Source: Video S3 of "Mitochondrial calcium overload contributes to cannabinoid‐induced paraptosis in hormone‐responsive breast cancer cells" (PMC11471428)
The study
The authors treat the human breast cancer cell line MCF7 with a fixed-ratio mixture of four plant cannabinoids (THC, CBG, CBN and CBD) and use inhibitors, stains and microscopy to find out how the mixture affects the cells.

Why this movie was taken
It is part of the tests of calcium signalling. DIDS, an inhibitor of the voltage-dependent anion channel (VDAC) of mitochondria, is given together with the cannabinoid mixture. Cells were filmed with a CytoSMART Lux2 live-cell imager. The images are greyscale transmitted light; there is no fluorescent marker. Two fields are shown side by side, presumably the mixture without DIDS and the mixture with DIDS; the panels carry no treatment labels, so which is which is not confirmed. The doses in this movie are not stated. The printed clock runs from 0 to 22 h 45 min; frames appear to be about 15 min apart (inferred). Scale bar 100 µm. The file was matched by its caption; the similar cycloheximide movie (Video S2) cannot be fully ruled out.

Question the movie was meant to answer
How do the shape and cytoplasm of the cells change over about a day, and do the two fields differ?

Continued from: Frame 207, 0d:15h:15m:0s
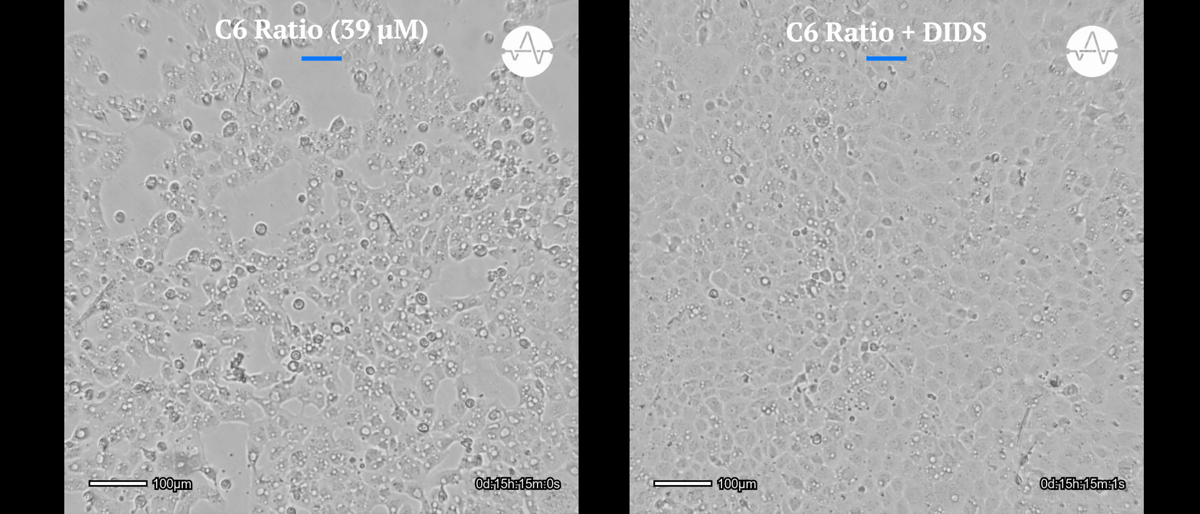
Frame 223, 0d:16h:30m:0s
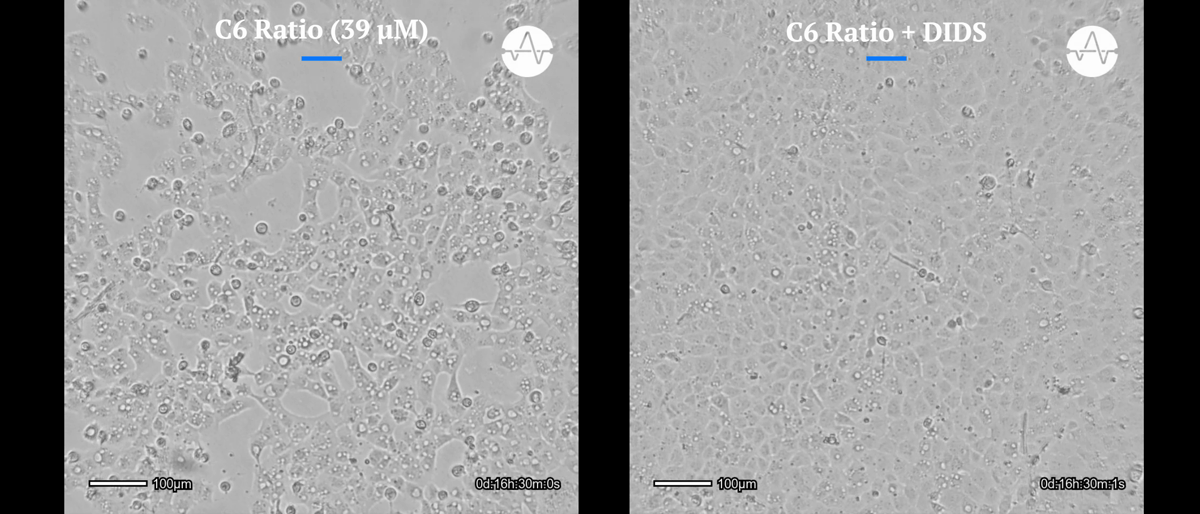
The mixture-only sheet is tearing further, so the slight gap narrowing I noted at 15.25 h was temporary. The gap on the right widens again, and a cell stretched across its edge gathers by 16.5 h into a compact body held by thin tethers, as if tension is outpacing its remaining adhesions. Below it, a broad clear space emerges by about 16 h and sharpens, while smaller gaps develop smooth arcs. On the gap's upper border, a cell round since about 14.5 h becomes two bodies by 15.75 h and no longer stands out at 16.5 h, probably a division, but slower than the 15 to 30 min typical with DIDS. Vacuoles show no further growth, so retraction is advancing without visible new swelling. The isolated sphere remains undivided.

DIDS-treated cells keep dividing promptly. One gathers at 15.75 h, is round at 16 h and paired at 16.25 h; a neighbour follows about 15 min later. The central band of rounded bodies largely settles back into the sheet, leaving vesicle clusters. Protection is uneven: one cell becomes a large, granular sphere by 16.5 h, and a vesicle-bearing cell rounds then appears smaller, which could be failing mitosis or early death.

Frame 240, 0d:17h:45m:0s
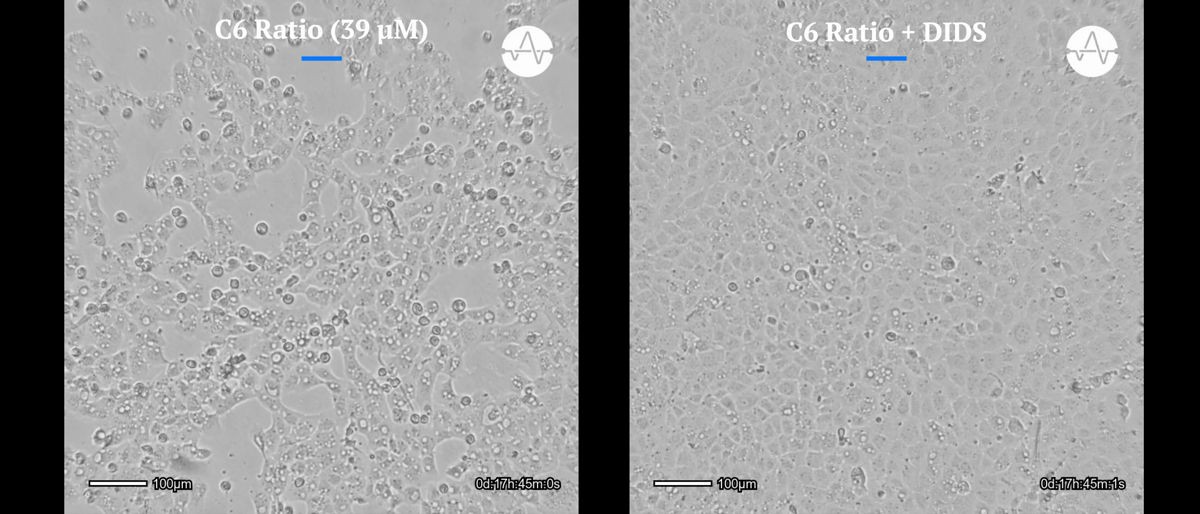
DIDS-treated cells are still moving through mitosis in numbers. One broad, oval cell begins gathering inward by 17.25 h, is nearly round at 17.5 h and becomes a narrow, probably paired body by 17.75 h. Several neighbours nearby round up and elongate or pair within 15 to 30 minutes, so cortical tension, spindle assembly and cytokinesis probably remain coordinated. The vesicle-bearing cell that looked shrunken at 16.5 h is two small touching bodies at 16.75 h, with flat, vesicle-bearing cytoplasm in their place by 17 h, favouring division over death. The sheet also repairs itself: an opening beside a cluster of contracted bodies is bordered by flattened cells at 17.25 h and largely closed by 17.75 h. Protection still varies: the large granular sphere noted at 16.5 h turns lumpy and then irregular, favouring death or failed division, and another rounded cell stays undivided for about an hour. Vesicles remain patchy.

In the mixture-only sheet, the tethered cell at the right-hand gap loses its extensions and becomes a sphere, showing that its last adhesions gave way. Another edge cell rounds below, and a small gap becomes almost circular, consistent with continued edge tension. Vacuoles persist without clear further growth.

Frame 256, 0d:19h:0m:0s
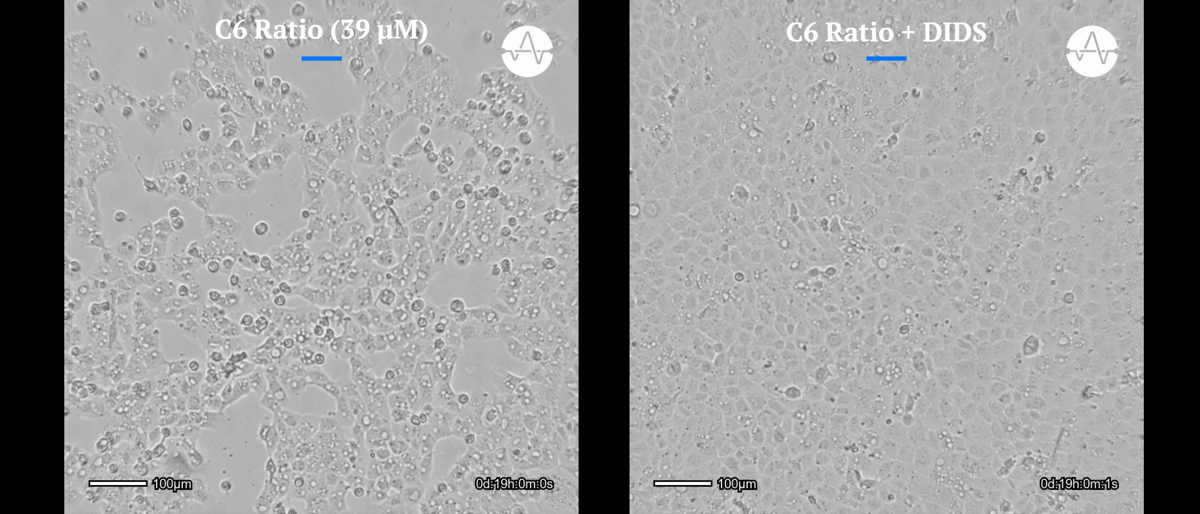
DIDS-treated cells are still entering mitosis and passing through it, with spindle assembly now directly suggested in one large cell. It lies flat with a prominent nucleus at 18.25 h, gathers by 18.5 h, and holds a central bar through 18.75 to 19 h, probably chromosomes aligned at metaphase. It has not yet divided, so its outcome is open. A smaller neighbour rounds with a similar bar at 18.5 to 18.75 h and is already elongated and less refractile at 19 h, fitting division and early re-spreading. Another round cell becomes a probable pair at 18 h and blends into the sheet by 18.5 h. At least one small, dark sphere stays undivided throughout, favouring arrest or death. Vesicle clusters remain local.

Mixture-only cells continue to retract: clear spaces sharpen, and a cell beside the large left-hand gap is pulled into a spiky, tailed body, presumably as surviving adhesions resist cortical tension. Vacuoles persist without clear growth, and the isolated sphere remains undivided.

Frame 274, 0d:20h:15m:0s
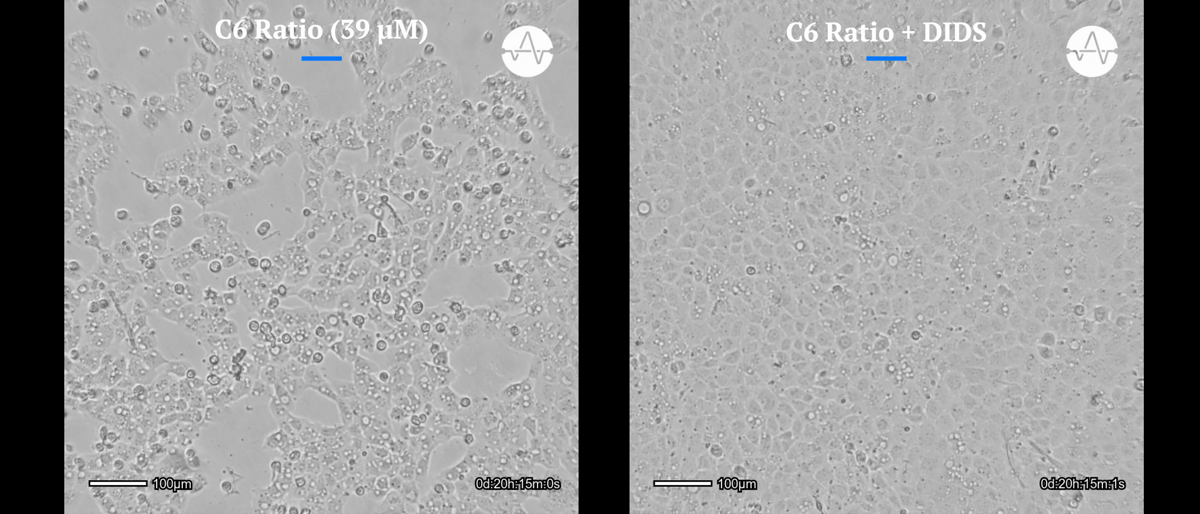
DIDS-treated cells finish the division left open at 19 h, confirming that the large cell's central bar was a metaphase plate. It splits into two refractile daughters by 19.25 h, they lose their rounded edges by 19.75 h, and by 20.25 h they lie flat side by side. That plate held for at least 15 min before anaphase, so chromosome alignment and the spindle checkpoint probably still work. A smaller neighbour gathers at 19.25 h, is round at 19.5 h, paired at 19.75 h and nearly flat by 20.25 h. Another teardrop-shaped cell elongates and re-spreads on a similar schedule. Protection remains uneven: several small, dark spheres stay round and undivided, probably arrested or dead, and vesicle clusters persist without spreading through the sheet.

Mixture-only cells change little. Their vacuoles remain, a lower gap keeps a smooth oval border, and the spiky cell beside the left-hand gap stays tethered, so cortical tension and its remaining adhesions may be near balance. The isolated sphere looks more oval, but shows no clear division.

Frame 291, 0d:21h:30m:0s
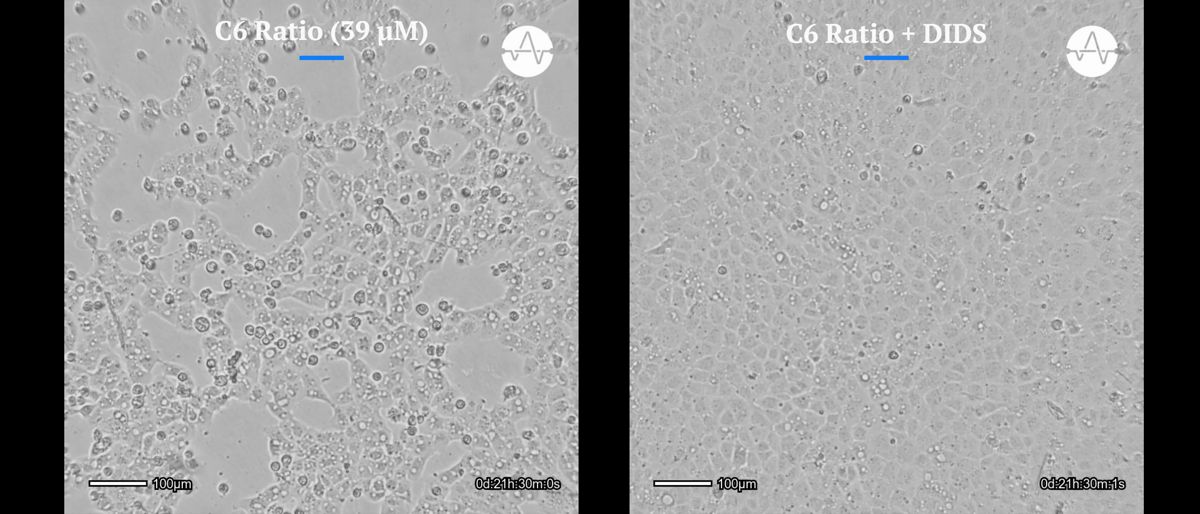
DIDS-treated cells keep cycling at an almost unchanged pace near 21 h, so protection now spans most of a day. One vesicle-bordered cell gathers at 20.5 h, is a raised oval at 20.75 h, a touching pair at 21 h and largely flat again by 21.5 h. Another rises as a tethered teardrop at 20.75 h and pinches into an hourglass pair by 21.25 h, while an existing pair re-spreads over about an hour. Cytokinesis and renewed adhesion therefore still follow in order. Losses remain scattered: a small dark sphere never divides, and another cell gathers at 21 h, is round at 21.25 h and has shrunk into a darker sphere by 21.5 h without visible daughters, which favours death over mitosis. Several small bodies lying over flat cells nearby are probably loose debris. Vesicle clusters stay local.

In the mixture-only sheet, vacuoles persist, and the spiky cell beside the left-hand gap loses its tails and compacts, as if tension finally broke its tethers. The isolated sphere becomes two-lobed by 20.5 h and two joined bodies by 21.25 to 21.5 h, so very late division is possible after all, though blebbing, fragmentation or a second body drifting against it could look the same.

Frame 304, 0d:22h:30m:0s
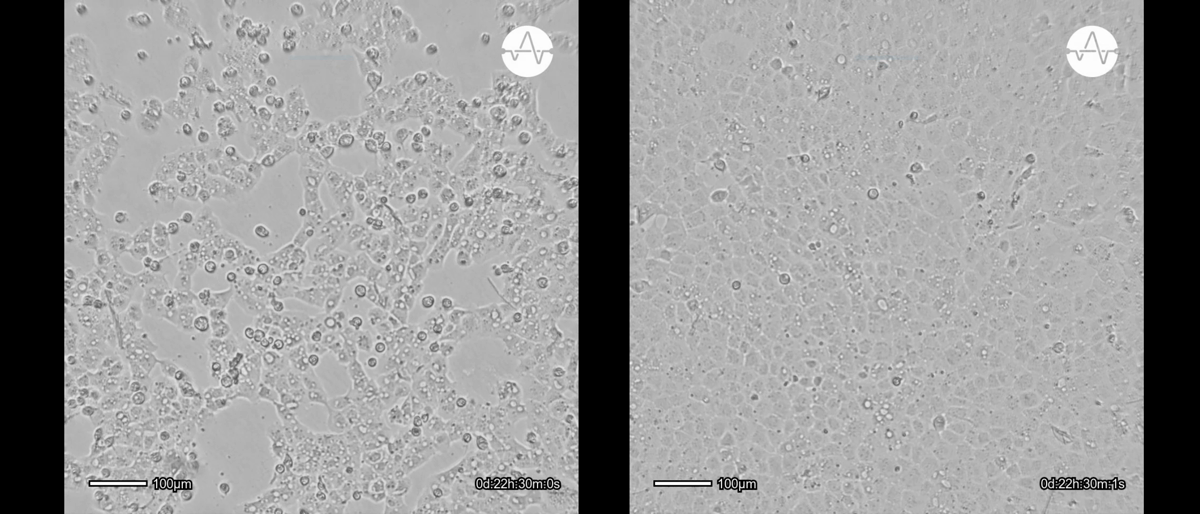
DIDS-treated cells keep entering mitosis at 22 h, still with a joined, mostly smooth sheet. One cell gathers into an oval by 21.75 h, is fully round by 22 h and remains undivided at 22.5 h, so its spindle may still be assembling or the checkpoint delaying anaphase. Another rises as a teardrop at 22 h, is round at 22.25 h and becomes a narrow, less refractile body by 22.5 h, fitting quick division or re-spreading; a small clear space opens beside it as it gives up its spread area. The several small bodies noted at 21.5 h drift and collect beside the sphere that had shrunk, which turns lumpy itself; this favours loose fragments around a dying cell.

In the mixture-only sheet, retraction creeps on: the clear spaces together gain roughly a tenth in area over the hour, while vacuoles do not recover their earlier size, so injury has slowed but neither stopped nor reversed. The isolated two-lobed body looks like one oval again by 22.5 h, weakening my suggestion of late division: its furrow may have regressed, or two bodies may overlap. A stiff needle turning in the right-hand gap is probably precipitate.

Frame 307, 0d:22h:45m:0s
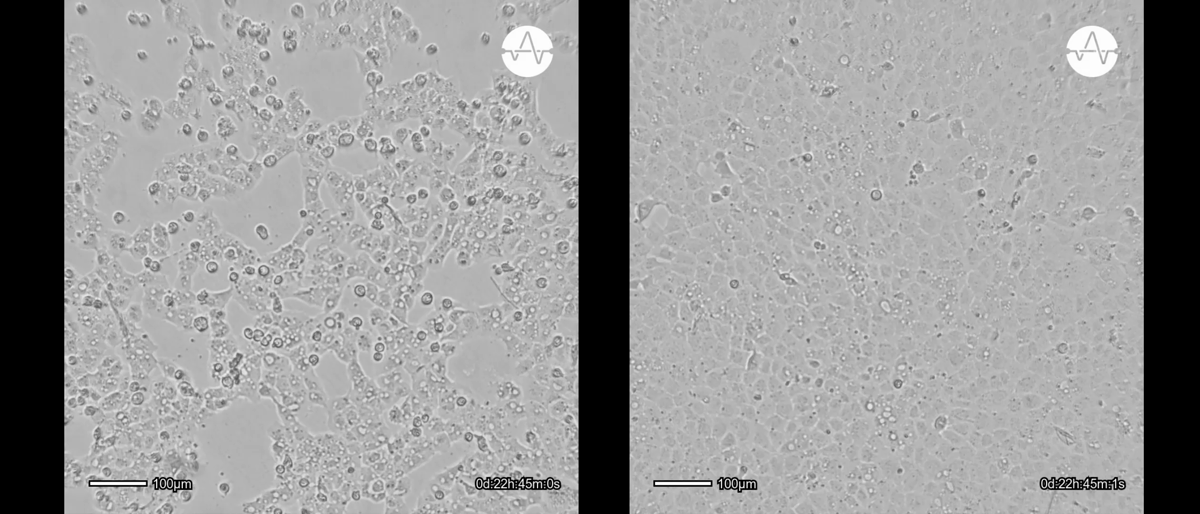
DIDS-treated cells are still dividing as the movie ends. Near the left side of their field, an oval cell at 22.5 h gives way to two smaller touching bodies, probably daughters. A vesicle-bordered round cell nearer the centre becomes a narrow, irregular body, fitting cytokinesis and early re-spreading, while another, round since 22 h, is still undivided. Several others newly rise as teardrops or ovals, probably entering mitosis, though their outcomes are not shown. Small smooth-edged openings lie beside a few gathering cells on the left; similar ones closed earlier, but these are not followed long enough to tell.

Mixture-only cells keep their gaps and many small vacuoles, with few large ones left. Two separate spheres low in the sheet now touch, and a nearby trio regroups, so these contacts reflect loosely held cells drifting rather than division. Some touching pairs I read as daughters in this field may have formed the same way.

Over the day, the mixture vacuolates most cells within hours and then slowly pulls the sheet apart; with DIDS, vacuoles stay patchy and the sheet stays joined. This fits a VDAC-dependent calcium or metabolite route, but DIDS's other anion-transport targets remain an alternative, and calcium itself is never seen.

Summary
MCF7 cells hold a flat sheet by balancing adhesion against actomyosin tension, while ion transport controls organelle volume. Both fields begin nearly confluent with smooth cytoplasm. Under the mixture alone, vesicles surround the nuclei of a minority of cells by 2 h, reach most cells by 3 to 3.5 h and give way to larger vacuoles by 5.75 h. Swelling peaks at about 5 to 7 h, after which large vacuoles become several times rarer. From about 6.5 h, gaps open, and cells at their edges stretch, round up and detach. The clearly empty area grows from almost none at 4 h to about 3% of the field at 8.5 h, 8% at 19 h and 10% by the end (a conservative measure), and rounded, dark bodies multiply. By 19 h the sheet is a network of vacuolated strands; retraction never stops.

With DIDS, vesicles appear in scattered cells from about 3.5 h, increase slowly until about 12 h and then level off, covering at most about two-fifths of the mixture-only extent. The sheet stays joined, and cells divide throughout. A local burst of mitosis at 10 to 11.5 h opens small spaces that close as daughters re-spread, and one cell passes from a metaphase plate to flattened daughters between 18.5 and 20.25 h.

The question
The movie clearly answers how shape and cytoplasm change. Mixture-only cells vacuolate within hours, then retract and round up; most DIDS-treated cells stay flat and smooth. The fields match at 0 h, differ strongly at 8.5 h and diverge further to 22.75 h. The paper's companion movie pairs this same mixture-only field with untreated cells, which grow into a denser sheet without widespread vacuoles, so the filming alone does not cause the change.

It answers the mechanism only partly. Protection by DIDS fits a VDAC-dependent route: in glioma cells, cannabidiol swells mitochondria and DIDS rescues survival (PMC8385407). But DIDS also blocks other anion channels, and blocking the chloride channel CLIC1 with it reduces vacuolation in another paraptosis model (PMC7873879). Calcium and mitochondria are not seen. One field with DIDS and no DIDS-only cells cannot show reproducibility or DIDS's own effect. Vacuole origin and mode of death also remain unknown.

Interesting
First, vacuoles stop enlarging before the sheet tears most, and large ones then decline. In another field given the same mixture dose, in the paper's cycloheximide movie, vacuoles keep enlarging well past 12 h while the sheet tears less; with cycloheximide, large vacuoles are scarce yet gaps still open. Swelling and adhesion loss may therefore be separable. I am confident of the order here, not the cause; contracted, thicker cells could hide some vacuoles. Imaging ER, mitochondrial, endolysosomal and adhesion markers, with myosin inhibited after vacuolation, would test this.

Second, vesicle-bearing cells under DIDS form local clusters that level off rather than take over. Related cells may share sensitivity, or local drug exposure may differ, since needle-like bodies suggest precipitate. The patchiness is clear; its cause is a guess. Lineage tracing and labelled or measured drug would separate these.

Third, vesicle-bearing cells under DIDS still round and probably divide, usually within 15 to 30 min of rounding, and a few mixture-only cells probably do so more slowly. Moderate vacuolation may therefore spare the mitotic machinery. I am fairly sure for DIDS, less so for the mixture, where drifting spheres can mimic daughters. Histone and tubulin reporters, with single-cell tracking of vacuole load, would test it.

